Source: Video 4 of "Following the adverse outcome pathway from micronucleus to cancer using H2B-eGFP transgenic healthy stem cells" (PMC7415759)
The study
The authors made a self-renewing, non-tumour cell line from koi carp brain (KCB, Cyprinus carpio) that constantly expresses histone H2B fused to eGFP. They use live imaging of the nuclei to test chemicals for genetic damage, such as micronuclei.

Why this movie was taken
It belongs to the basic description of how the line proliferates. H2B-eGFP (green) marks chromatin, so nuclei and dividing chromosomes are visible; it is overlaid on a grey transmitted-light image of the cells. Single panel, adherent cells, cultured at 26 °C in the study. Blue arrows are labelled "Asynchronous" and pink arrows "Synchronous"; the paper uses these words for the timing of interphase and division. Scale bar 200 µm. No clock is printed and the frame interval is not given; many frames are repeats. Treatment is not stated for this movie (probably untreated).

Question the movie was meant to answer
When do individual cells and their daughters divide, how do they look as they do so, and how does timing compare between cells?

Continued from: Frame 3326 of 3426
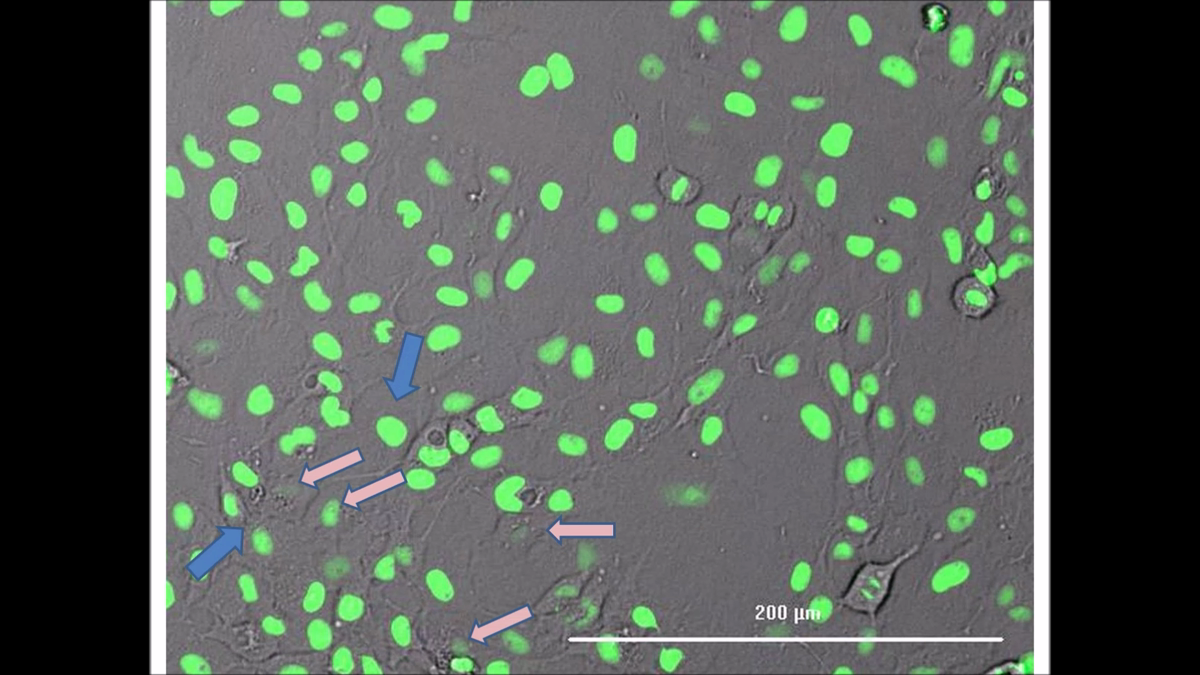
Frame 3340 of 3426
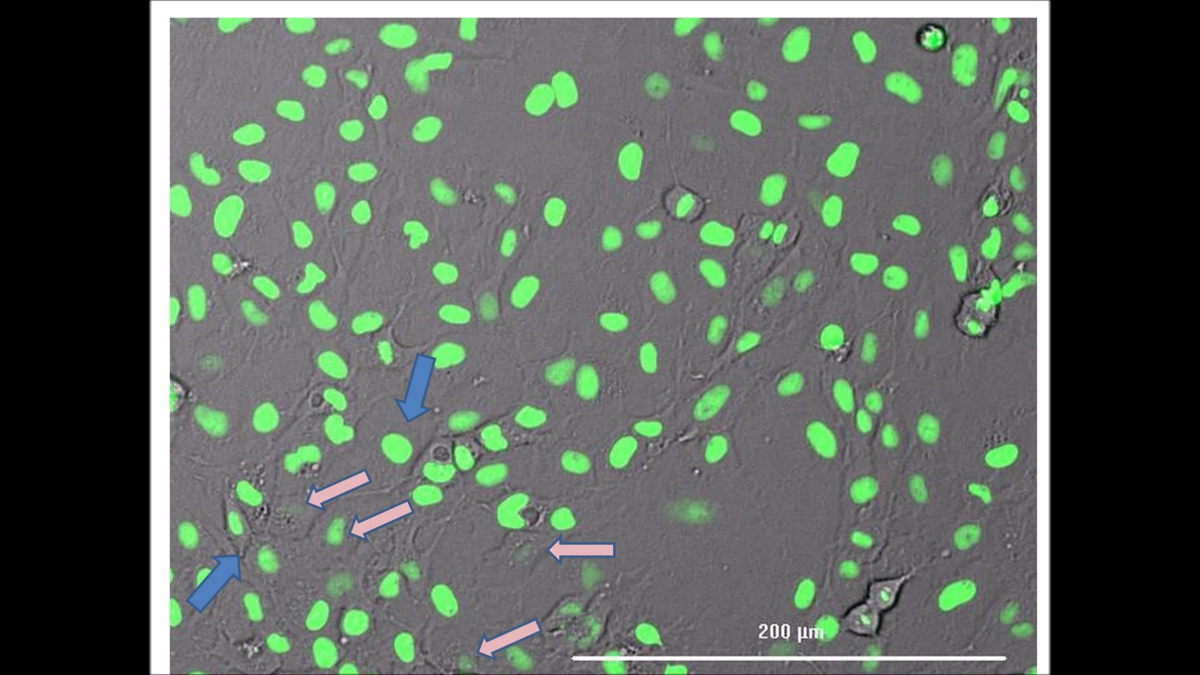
The mitotic cells carry on through division, each at its own pace. The lower-right cell has gone from anaphase into cytokinesis: its chromatin sets have moved from about 5 to 15 µm apart, and its body has pinched into two bright lobes, each holding one set. In animal cells generally, an actomyosin ring makes this cut between the segregated chromosomes; complete separation is not resolved here.

The spherical right-edge cell has lengthened and its plate is gone, with a small chromatin mass now at one end. It has probably passed anaphase, although neighbouring nuclei obscure the second set. The upper-centre cell, which also had a plate before, still holds it in a round body, so time spent in metaphase differs between cells. Above the right blue-marked sister, the ragged cell's chromatin has narrowed into a jagged bar, supporting prometaphase and suggesting congression toward a plate.

That sister remains in smooth interphase, the left sister's daughters stay about 22 µm apart, and the pink-marked daughters show no mitotic chromatin.

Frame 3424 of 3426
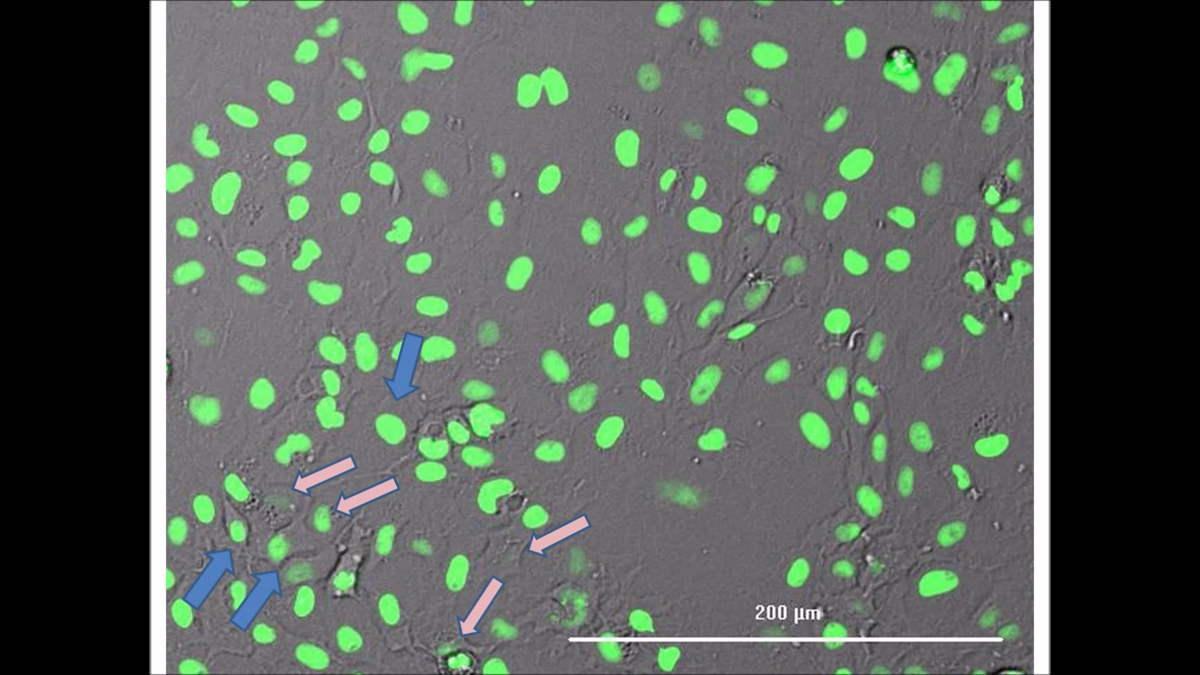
All the mitoses I was following have run on toward interphase, except that the right-edge cell's daughters are hard to sort from crowded neighbours. Above the right blue-marked sister, the jagged bar split into two compact sets in an anchored, contracted body; these soon swelled into smooth nuclei, so chromatin decondenses quickly after division. The upper-centre cell's plate also split, leaving daughters about 14 µm apart, so its longer metaphase was a delay, not an arrest. The lower-right daughters have flattened and faded as their chromatin loosened.

Between the marked groups, a smooth nucleus has just condensed into a compact clump as its body contracted, probably prometaphase or metaphase. Clumped chromatin in a refractile body beside the lowest pink-marked daughter seems separate from that daughter's dim nucleus.

The left blue-marked sister's daughters, now both marked, remain about 20 µm apart in interphase. Their aunt, the right sister, ends the recording undivided, either slow-cycling or quiescent. The pink-marked sisters divided nearly together, so sister synchrony varies by lineage.

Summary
Koi carp brain cells proliferate as an attached, motile sheet in which each cell largely keeps its own schedule. H2B-eGFP shows smooth interphase nuclei condensing into ragged prometaphase chromatin, aligning as plates and splitting into two sets. Daughters then separate, respread and migrate. The interval is unknown, but each recorded image is held for about eight frames, so durations can be compared in images.

The blue-marked mother reached anaphase at about frame 211 and the pink-marked mother at 337. Staggered mitoses, with quiet stretches at 2619 and 3242, roughly doubled the nuclei in view, from about 75 to 155. The pink-marked sisters reached anaphase almost together, at about 2407–2419. The left blue-marked sister showed prometaphase at 2869 and split at 2959–2971; the right one stayed in interphase to 3424. A few cells died, with blebbing or speckled chromatin. Contact and crowding did not visibly stop division.

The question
The movie answers this clearly for order, appearance and relative duration, but not in hours. Dividing cells condense their chromatin and contract, often into anchored stars and sometimes into spheres; both forms occur within one sister pair (2407). Timing across the sheet is asynchronous. Within lineages, the pink-marked sisters were nearly synchronous, although the lower entered mitosis first and the upper finished marginally ahead. The blue-marked sisters were not. From mother's to daughter's anaphase took about 260 images for the pink-marked lineage, about 345 for the left blue-marked sister, and at least 400 for the right, which may be slow or quiescent. The arrow labels fit sister timing best. Two lineages cannot show how common each pattern is.

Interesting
First, mis-segregation appears here, in cells that are probably untreated. A cell at 1105 left H2B-eGFP between its anaphase sets, then dots beside both daughters; a chromatin thread joined two others (1243–1327). Micronuclei arise from such lagging chromatids and bridges in HeLa cells under replication stress (PMC2851613). Fairly confident of the lagging piece, less of enclosed micronuclei. Score untreated cultures at high magnification with lamina and centromere markers, to set the baseline for chemical tests.

Second, a lower-edge cell stayed condensed from about 1813, roughly 100 images against about 3–11 in the marked cells, then divided in two by 2635. One daughter's chromatin became dim, patchy and ring-like. The long arrest and division are clear; a checkpoint cause is a guess. Image tubulin and kinetochores, and test whether inhibiting the checkpoint kinase Mps1 shortens the delay.

Third, both pink-marked sisters lost about a third to nearly half of their H2B-eGFP signal between about 1430 and 2280, while the typical nucleus changed little and neither had divided or enlarged its nucleus. Halving at division cannot explain this; transgene silencing with replacement by unlabelled histone during replication might. The fall is a lower limit because bright nuclei saturate the display. Track calibrated fluorescence with a DNA dye and measure transgene transcripts. Dim cells could hide micronuclei.

